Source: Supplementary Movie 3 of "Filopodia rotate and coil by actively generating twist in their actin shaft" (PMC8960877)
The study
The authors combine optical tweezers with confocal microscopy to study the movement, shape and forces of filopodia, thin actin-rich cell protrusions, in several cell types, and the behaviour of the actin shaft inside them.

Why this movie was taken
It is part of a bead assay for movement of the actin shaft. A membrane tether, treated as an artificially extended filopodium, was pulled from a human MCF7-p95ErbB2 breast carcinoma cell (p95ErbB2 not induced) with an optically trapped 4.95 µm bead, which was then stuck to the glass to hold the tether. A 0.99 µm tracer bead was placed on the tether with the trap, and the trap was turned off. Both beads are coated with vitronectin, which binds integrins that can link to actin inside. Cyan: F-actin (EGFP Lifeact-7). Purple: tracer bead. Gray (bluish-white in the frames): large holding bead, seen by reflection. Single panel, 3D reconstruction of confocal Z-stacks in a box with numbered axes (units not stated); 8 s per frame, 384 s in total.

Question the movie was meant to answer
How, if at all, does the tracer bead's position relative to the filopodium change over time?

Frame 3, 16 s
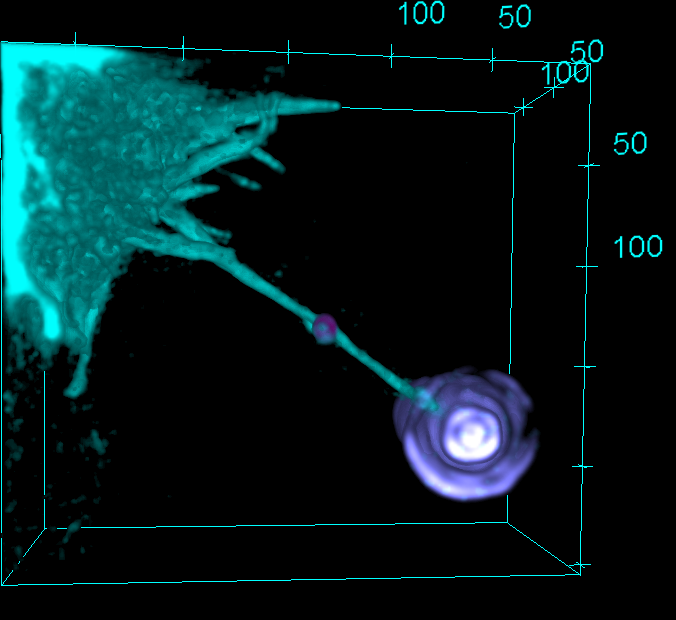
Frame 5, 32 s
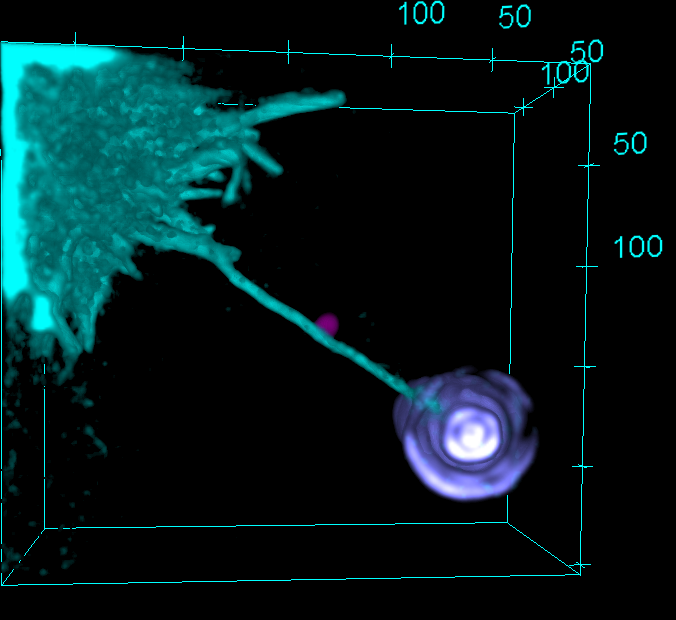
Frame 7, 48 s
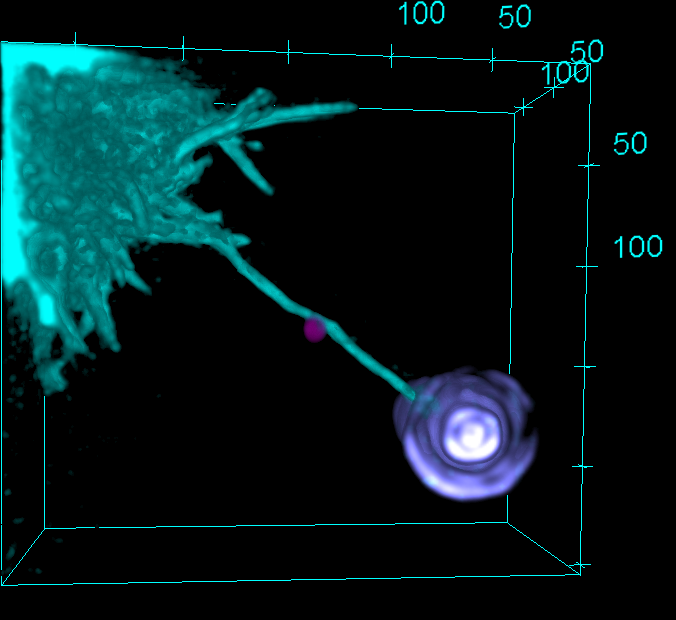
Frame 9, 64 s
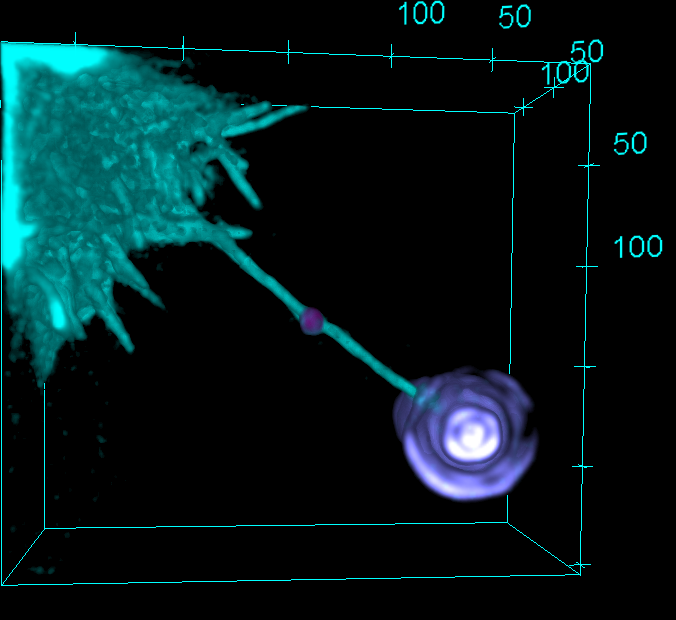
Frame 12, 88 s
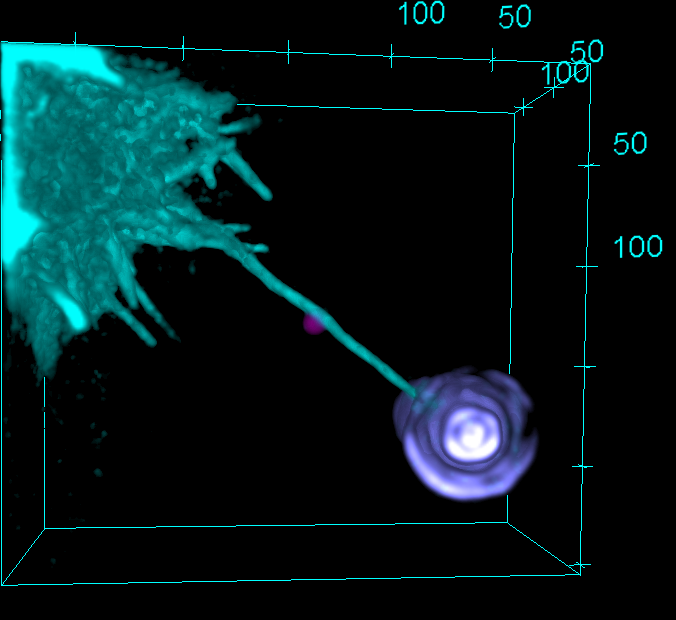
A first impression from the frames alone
Cellward speed stays nearly constant while turning speed varies about twofold, so the helix has no fixed pitch. Seen: I compared the bead only at front passages (about 16, 64, 104, 144, 200, 232, 288 and 336-352 s), which removes the tilted-orbit wobble. By eye, it moves cellward about half a bead diameter in each of the first two intervals. It moves about half a diameter over the two probable fast turns from 144 to 200 s, about a third in the 32 s turn ending at 232 s, and about 0.6 in the slow 56 s turn ending at 288 s. Cellward advance therefore follows elapsed time rather than turns, and advance per turn varies about twofold. The comparison of the 32 s and 56 s turns does not depend on the unresolved 160-176 s step. Inference: one rigid screw-like motor, such as a myosin walking a fixed helical path on the bundle, should keep the pitch constant. Separate control of rearward flow and rotation fits better: flow set by tip assembly and basal pulling, rotation limited by torque, anchorage or a slipping link. The summary gives only an average advance per turn, which hides this.

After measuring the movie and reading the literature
Bead's forward and turning speeds partly separate
In the one bead that could be tracked, forward creep along a thin actin-filled protrusion stayed steady for about four and a half minutes while its turning appeared to speed up and slow down, but in the last minute and a half both motions slowed together.

This rests on one bead on one tether. The test that would settle it, 3D tracks from several beads, could not be run, and the whole-movie test came out against the first reader.

A vitronectin bead spirals along a pulled tether toward the cell. The reader proposed that it advances with time rather than turns, so its helix has no fixed pitch. I tracked bead and shaft in all 48 frames and unwrapped the angle from side offset and hand-scored occlusion. Over about 8.3 turns, turn times are 50, 37, 39, 30, 27, 36, 50, 60 s. The paper's Fig. 2f already displays this unevenness.

Forward motion has two parts. From 16 to 280 s it is steady near 0.27 px/s (about 13 nm/s) while turning goes 0.0236, 0.035, 0.0225 Hz. Time explains position better than turns by 21 BIC, and constant pitch is rejected at p=0.001. Because I picked that window after seeing the data, I simulated constant pitch allowing any end frame and 20 degree phase errors: 0 of 600 runs matched, or p=0.005 with one turn fewer.

Against it: after 280 s speed and turning both fall by about half. Over the whole movie, constant speed is rejected, turns explain position better than time, and constant pitch is only borderline. Single-turn advances fit constant pitch with noise. The fast middle hangs on one turn sampled at half-turn steps; without it, uneven turning before 280 s is not detectable, though non-constant pitch is.

What is seen is a stretch of non-constant pitch and a later joint slowing. What sets flow or rotation is untested, as is whether the shaft's spin changed or the bead's link slipped. Lifeact wraps the bead near the cell at 336-352 s, but slowing began earlier.

There is no independent repeat. Movie 4 is the same acquisition re-rendered and shows only that rendering error is small. Published cell 1 looks uneven by eye.

No figure or passage that I read in the paper, Supp. Figs 4-7, Supp. Table 1 or the review file compares axial with angular speed. A side result, for this bead only: the table's 0.13 um/s is about ten times my axial speed, but near its total spiral path speed of 0.10-0.13 um/s.

Searches found no within-bead pitch variation in filopodia. Nearest are the source itself and in vitro myosin IC corkscrewing, with fairly constant pitch.

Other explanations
1. Fixed-pitch screw plus measurement error (about 20%). For: whole-movie fit favours turns (BIC 114 v 126), constant pitch borderline at p 0.02-0.06, both slow late. Against: at 16-280 s p=0.001, and 0 of 600 constant-pitch runs match, or p=0.005 with one turn fewer.
2. Miscounted turn at frames 21-23 (about 15%). For: half-turn steps at 8 s; without it the middle is slow (0.019 Hz) and unevenness in turning is not detectable. Against: the order front/up/behind/below continues in both renderings; time still beats turns by 15 BIC.
3. Bead link slipping around the shaft (about 35%, overlaps the main reading). Cannot be separated here; Movie 4 is not an unlinked control despite one caption line.
4. Late slowing from the thick base or neighbouring protrusions (about 50% for that phase). For: Lifeact surrounds the bead in frames 43-45. Against: slowing starts near frame 35-36.
5. Perspective, tilt or non-sinusoidal wobble in the 2D rendering (about 15%). Could bend axial position slowly; cannot itself change turn timing.

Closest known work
Nearest: PMC8960877 (source, opened): same bead; plots the uneven turning and the track, reports an average frequency. Silencing myosin Va, Vb or X lowers free-tip angular velocity, mDia1 does not. New here: only the comparison of axial with angular motion within this one bead.
PMC10646037 (opened, passages): myosin IC corkscrews gliding actin in vitro with pitch 0.58 +/- 0.16 um, relatively constant within a trace, longer at lower PI(4,5)P2; single filaments, not filopodia. Similar size to 0.48 um is only a lead.
PMC5346999 (opened, passages): myosin X on filopodia steps sideways both ways; motor, not shaft, motion.
PMC2518865 (opened, passages): virus on filopodia moves 2.2 +/- 0.8 um/min, retrograde flow 1-5 um/min; no rotation in passages read; this bead is slower, about 0.7 um/min.

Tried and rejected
- Single per-turn advances: too noisy; constant pitch gives the same scatter.
- Whole-movie constant speed: rejected, p about 0.004.
- Fixed axis, other end point, occluded frames removed: same whole-movie result.
- Window chosen after seeing the data: tested against every end frame 28-48; the result stands.
- One turn fewer: non-constant pitch stands (p=0.005), uneven turning in 3-36 does not.
- Movie 4 as unlinked-bead control: same cell and frames.
- Digitising Fig. 2d and the authors' raw data: not done (small projected plot; no network).

